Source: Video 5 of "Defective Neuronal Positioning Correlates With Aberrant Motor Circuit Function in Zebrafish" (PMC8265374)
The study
The authors ask whether the position of motor neurons matters for the circuit they serve. They use off-limits (olt) zebrafish, which carry a loss-of-function mutation in frizzled3a; in these mutants the facial branchiomotor neurons, which innervate jaw and gill muscles, do not migrate out of their birthplace in the hindbrain. They record spontaneous mouth opening through lower jaw movement ("gape").

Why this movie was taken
It is the mutant example in the jaw movement assay; a separate movie shows a wildtype sibling. One live 7 dpf (days post fertilization) olt-/- larva is seen from the side, single panel, head to the left, with the large dark eye in the middle and the lower jaw at lower left. The trunk is held in agarose and the head is free. Brightfield stereomicroscope, 90× magnification, no fluorescent marker. Caption: 18 frames per second, 600 frames, speeded up 1.65×; the file contains many repeated frames. No clock or scale bar is visible in the frames supplied.

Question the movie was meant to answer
Does the lower jaw of this larva move, and if so how often, how far and in what pattern over time?

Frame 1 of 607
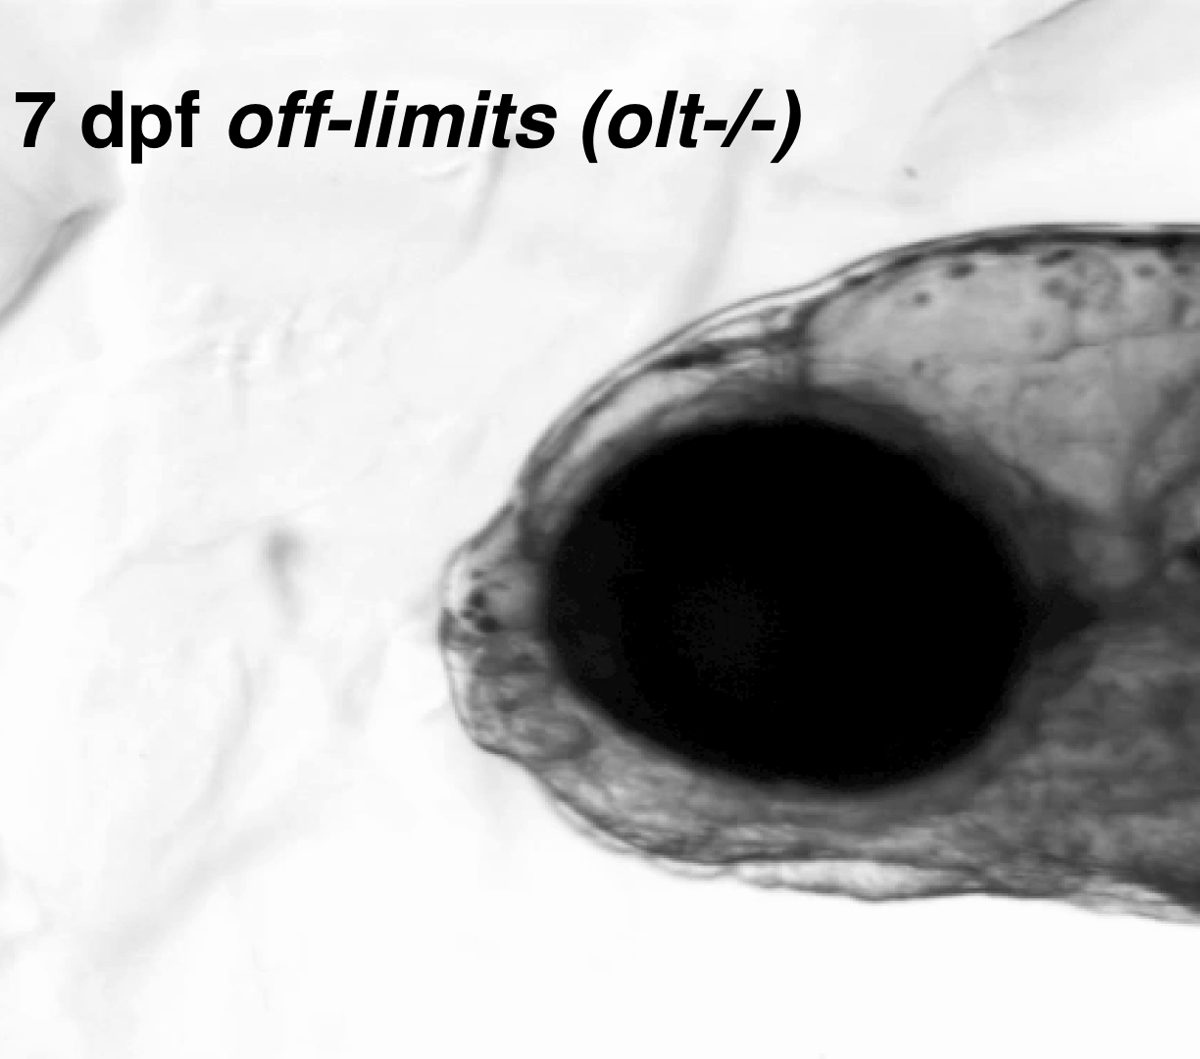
The larva's lower jaw is a cartilage lever, Meckel's cartilage, hinged behind and below the eye and swung by small paired muscles. In zebrafish generally, trigeminal motor neurons drive the adductors that close the mouth, while ventral muscles pull the jaw and hyoid to open it, and facial branchiomotor neurons supply the hyoid part of that set. Rhythmic hindbrain input normally makes these pools fire in bouts, so the mouth gapes repeatedly, moving water across the gills and later helping capture food. Facial neurons are born in rhombomere 4 and normally migrate back to rhombomeres 6 and 7. Without working Frizzled3a they stay near their birthplace, so the movie probes whether the circuit still drives the jaw from the wrong address. The neurons themselves cannot be seen here; jaw movement is the readout of their output.

At this instant the mouth appears closed or nearly so: the blunt tip of the lower jaw sits against the snout, just below the pigment cells there, with no clear gap between them. The jaw and throat floor are well formed, so a gross lack of jaw tissue is unlikely to limit movement. One frame cannot distinguish a paralysed jaw from the pause between two gapes.

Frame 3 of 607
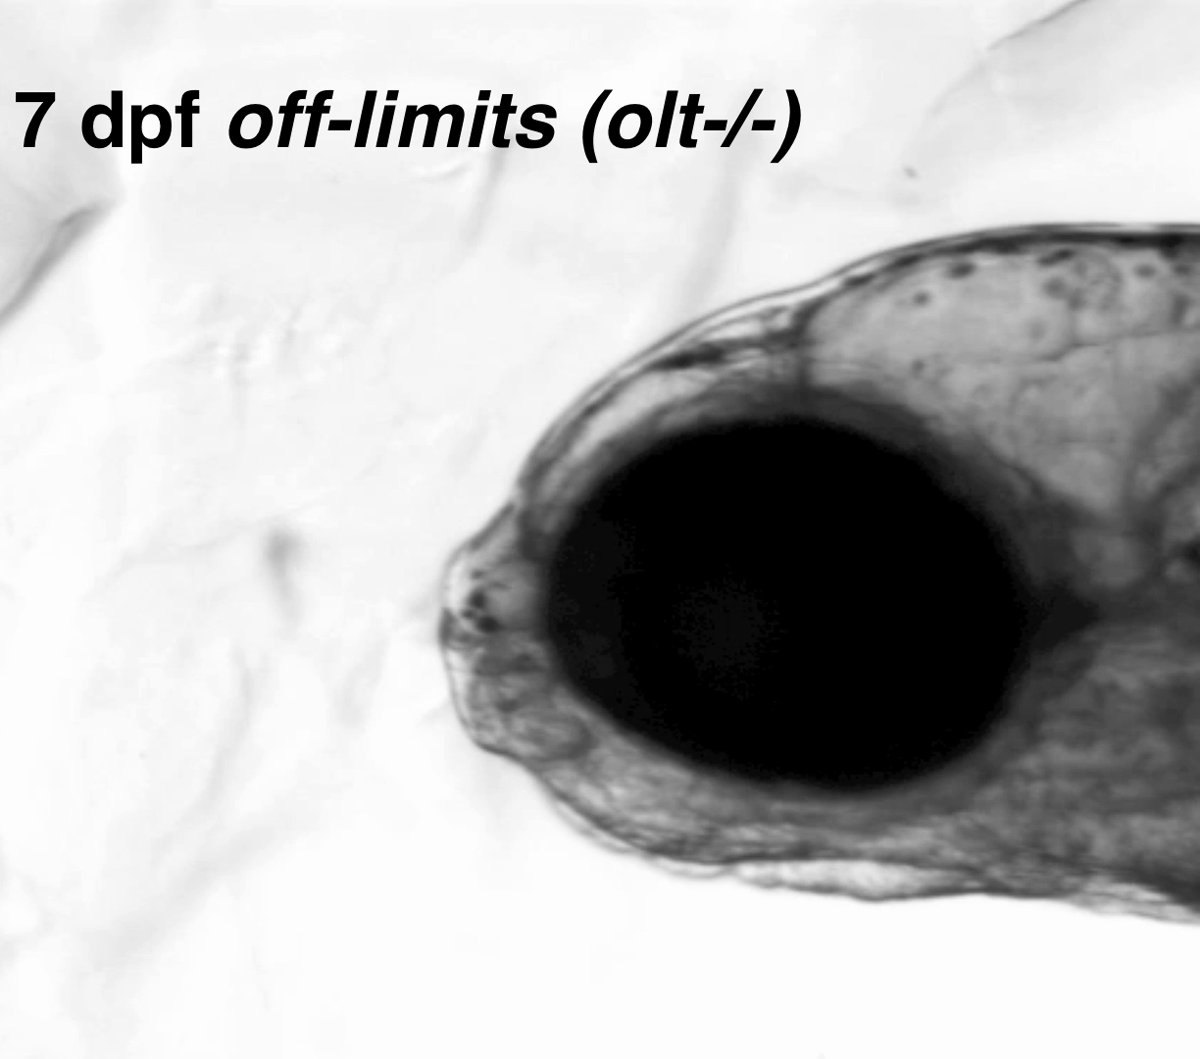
The larva shows nothing new here: its lower jaw tip, throat floor, eye and brain are identical to the first frame, and the two frames are repeats of one exposure rather than two moments in time. They therefore cannot show that the jaw is resting, or that the opening and closing muscles hold a steady pull.

A new exposure appears only about every third of a second of the animal's time, so movements quicker than that will be caught once or not at all. A silent motor pool, a weak one that fails to move the jaw, and a normal pause between gapes all still fit.

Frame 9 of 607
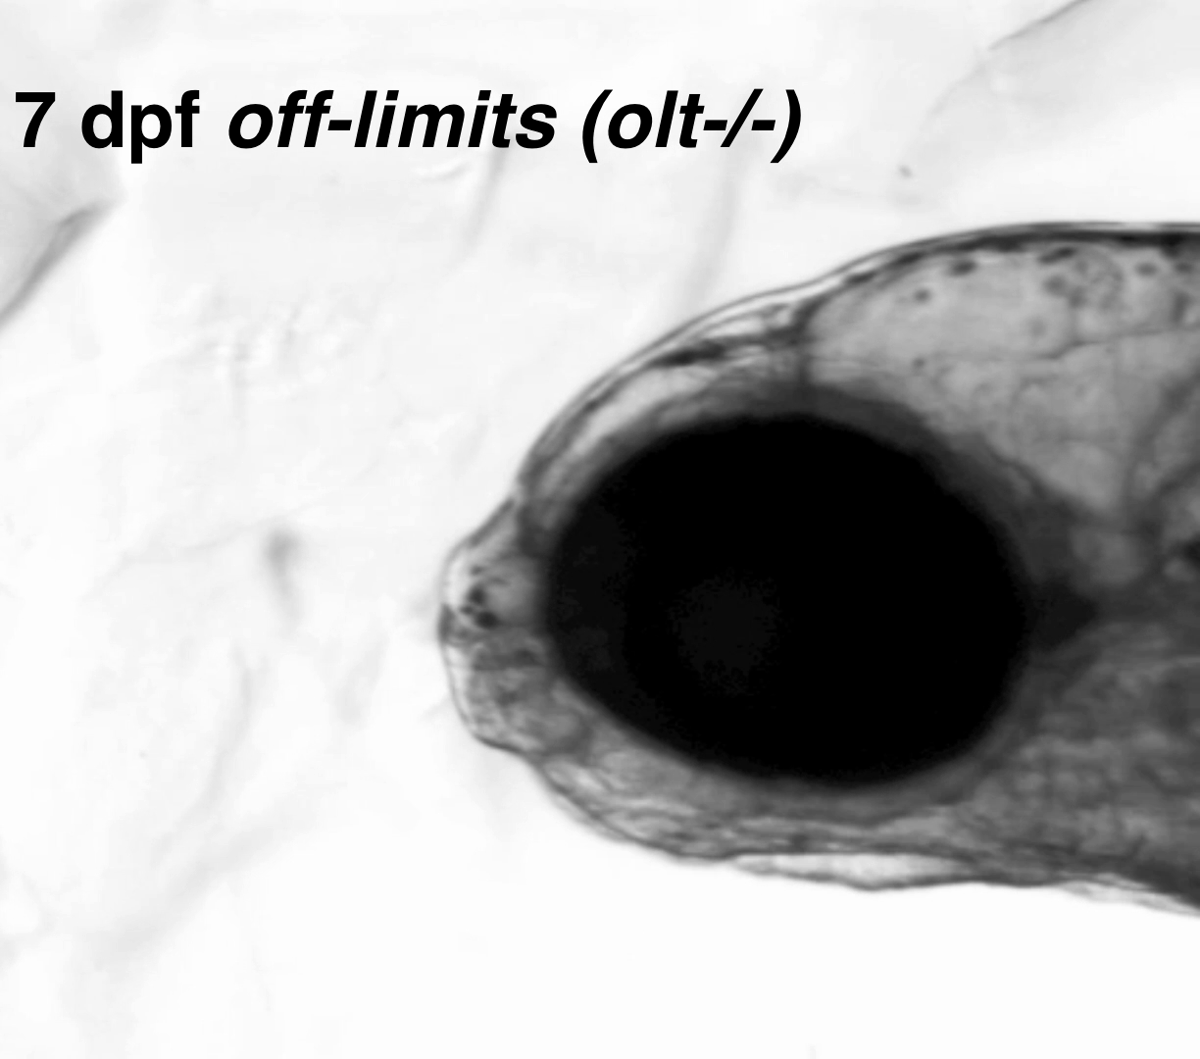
The larva raises its throat floor and closes its jaw the last little way, the first sign of movement in the jaw and gill apparatus. Between two exposures, about a third of a second apart, the soft tissue over the hyoid region draws up beneath the eye by about 2% of the eye's length and the pale strip along its underside thins. The underside of the lower jaw rises too, by about 1% of the eye's length, while the eye and brain stay still, so this is not the head tilting.

In zebrafish the protractor hyoideus, formed from intermandibularis posterior and interhyoideus with trigeminal and facial supply, mainly raises the hyoid bars, and the hyohyoideus inferior draws the hyoid arch together (PMC2270811). The misplaced facial neurons may therefore be driving part of this lift. Elastic recoil from an earlier depression of the floor would look similar. The apparatus is not immobile, but no open mouth is seen and rhythm cannot be judged from one movement.

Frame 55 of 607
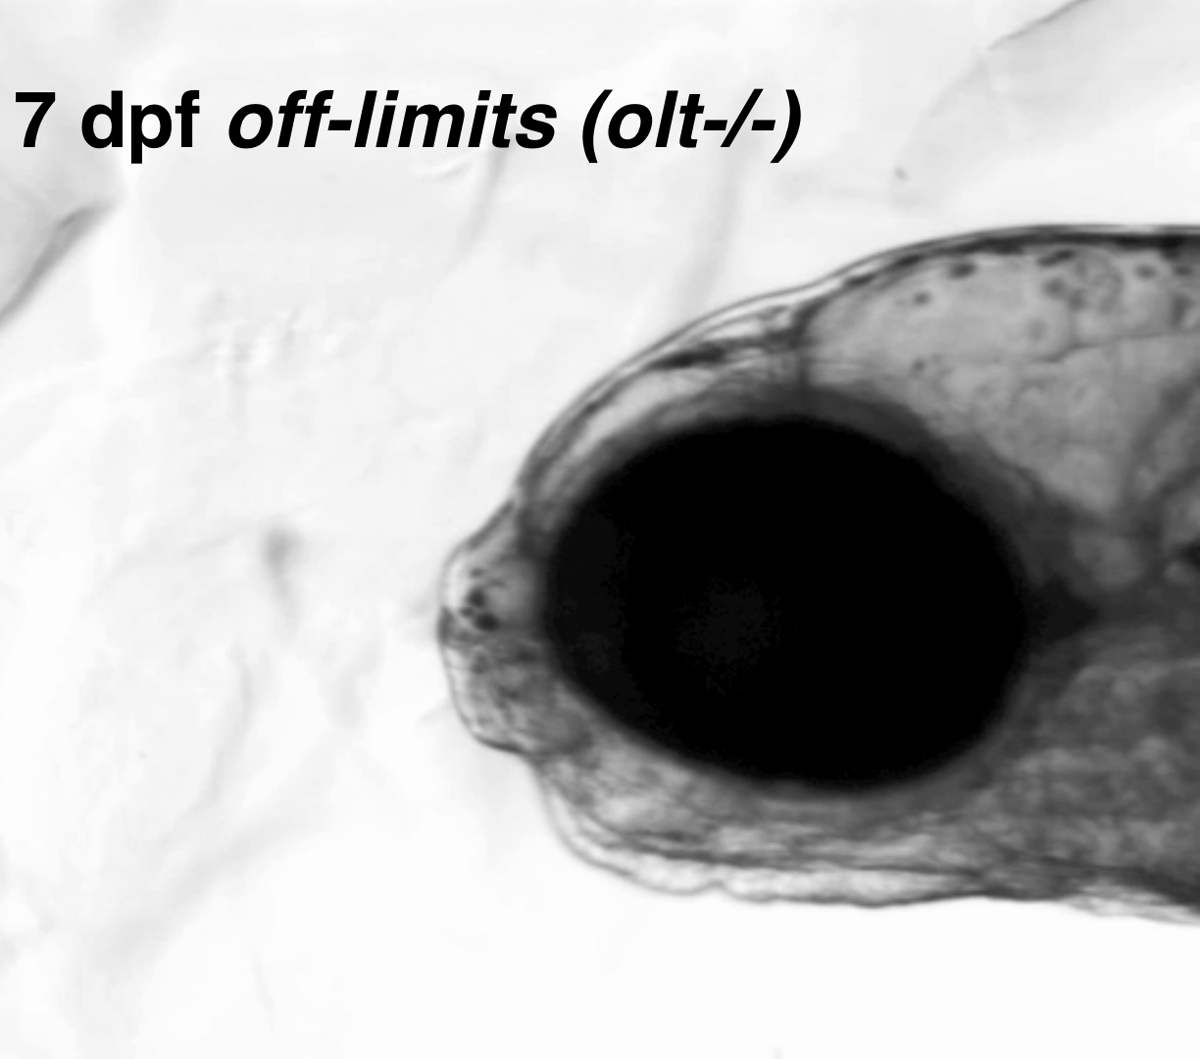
The larva lowers its throat floor while its mouth stays shut, and makes one more small hyoid stroke on the way. The soft tissue of the hyoid region swells downward over about 1.3 seconds, by some 5% of the eye's length, and the sloping outline behind the lower jaw becomes a rounded bulge. The floor then lifts again by about a third of that distance in one step, and settles back over the next 0.7 seconds. The jaw tip hardly moves and the eye stays still, so this is not the head tilting.

The gradual descent fits relaxation of the hyoid muscles, letting elastic tissue sag back. Alternatively the sternohyoideus, which pulls the hyoid down under hypobranchial nerves, could lower it without the misplaced facial neurons. The quick second lift is harder to explain by recoil alone and fits a brief contraction of the hyoid elevators. Two lifts about two seconds apart do not establish a rhythm, and no clear gape has appeared.

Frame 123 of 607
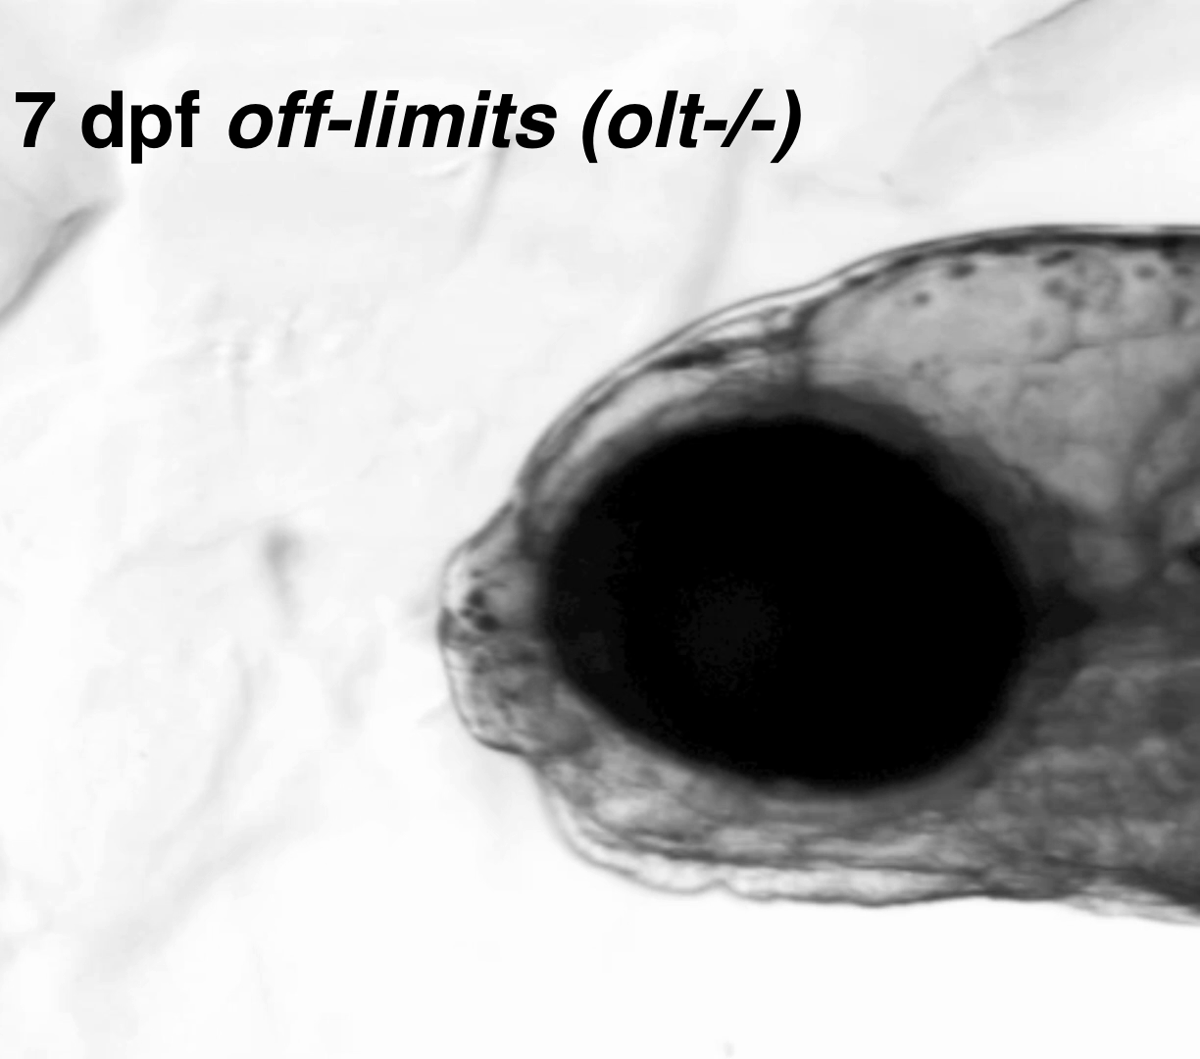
The larva rests its throat floor for about two seconds, then makes two hyoid strokes with its mouth closed. In the first, the floor draws up beneath the eye by about 4% of the eye's length over two exposures and the pale strip beneath it thins. It sinks most of the way over the next 0.7 seconds, and a smaller lift follows about a second after the first peaked. By the end the floor is low and rounded again. The lower jaw dips very slightly with the second stroke, and the eye stays still.

Each lift is quick and each return slower, which fits brief muscle shortening followed by relaxation, with the low floor as the resting position. The protractor hyoideus and hyohyoideus are likely movers, so the misplaced facial neurons may be firing, though the trigeminal part of the protractor could contribute. The strokes come close together, so the hyoid muscles are receiving repeated drive. No gape is seen, but one shorter than a third of a second could fall between exposures.

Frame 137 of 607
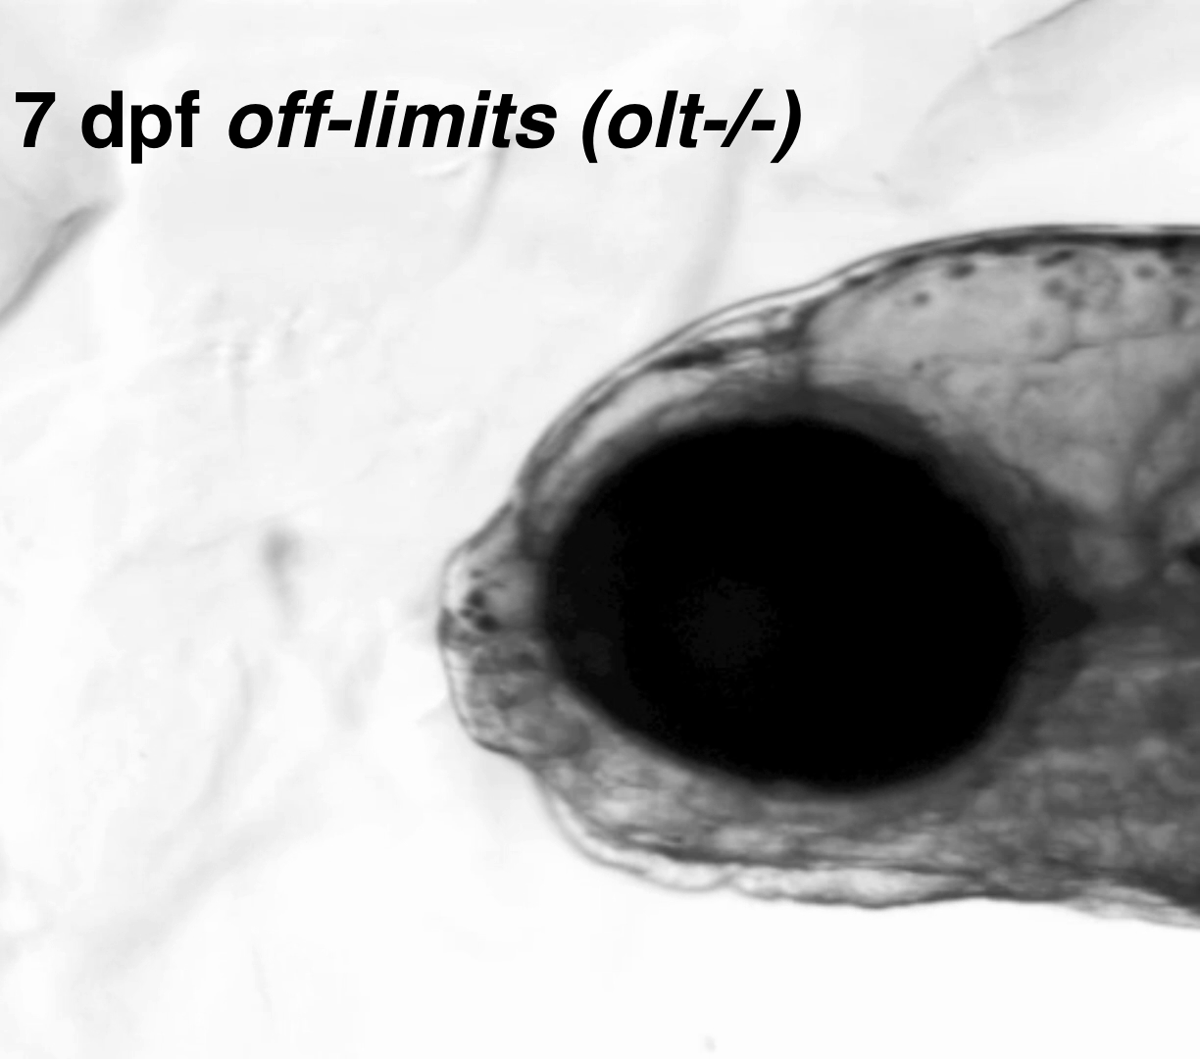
The larva gapes: its lower jaw swings down from the snout and is shut again one exposure later. The jaw's underside drops by about 6% of the eye's length, exposing pale, thin tissue at the side of the mouth, probably the stretched lip or cheek membrane. The eye and snout stay still, so the jaw itself is turning on its hinge. The mouth is closed in the exposure before and the one after, each about a third of a second away, so the gape lasted less than about 0.7 seconds and its true duration is not resolved.

Ventral muscles probably pull the jaw open, and the trigeminal-driven adductors, helped by elastic recoil, shut it. The hyoid floor descends only by about 1% of the eye's length, so a large sternohyoideus stroke is less likely than pull by the protractor hyoideus, whose intermandibularis and interhyoideus parts have trigeminal and facial supply. This mutant can therefore gape. The gape follows the two hyoid strokes within about two seconds, but one opening cannot show how much the misplaced facial neurons contributed, or whether gapes are rarer or smaller than in a sibling.

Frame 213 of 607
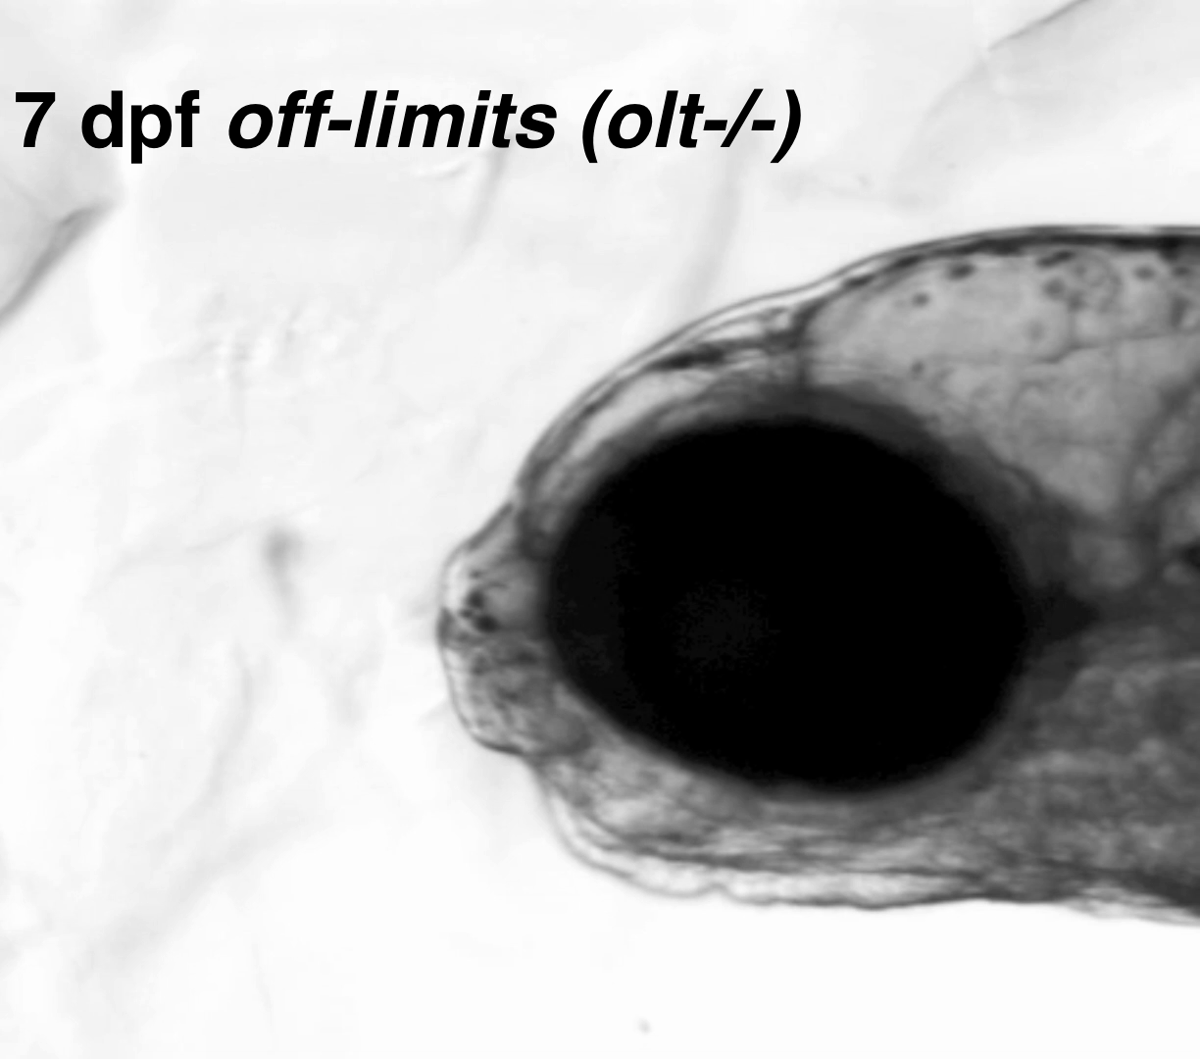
The larva's hyoid apparatus cycles again while no open mouth is seen. The throat floor, only slightly raised just after the gape, settles mostly within 0.6 seconds and rests for more than a second. It then lifts in a single step of about a third of a second, by some 4% of the eye's length, and sinks back over about 1.4 seconds, with the lower jaw a trace lower near the end. A rest follows. The eye stays still, so the head is not tilting.

Fast lifting and slower sinking suggest brief muscle shortening, probably by the protractor hyoideus and hyohyoideus, followed by relaxation and elastic return. The low floor again looks like the resting position. If so, the misplaced facial neurons may still activate their muscles, though trigeminal-supplied fibres could contribute.

This lift is about three times larger than the slight elevation left after the gape. It may be a hyoid stroke that leaves the jaw closed, or part of another gape too brief to be caught. The floor movements recur, but no regular gape rhythm is established.

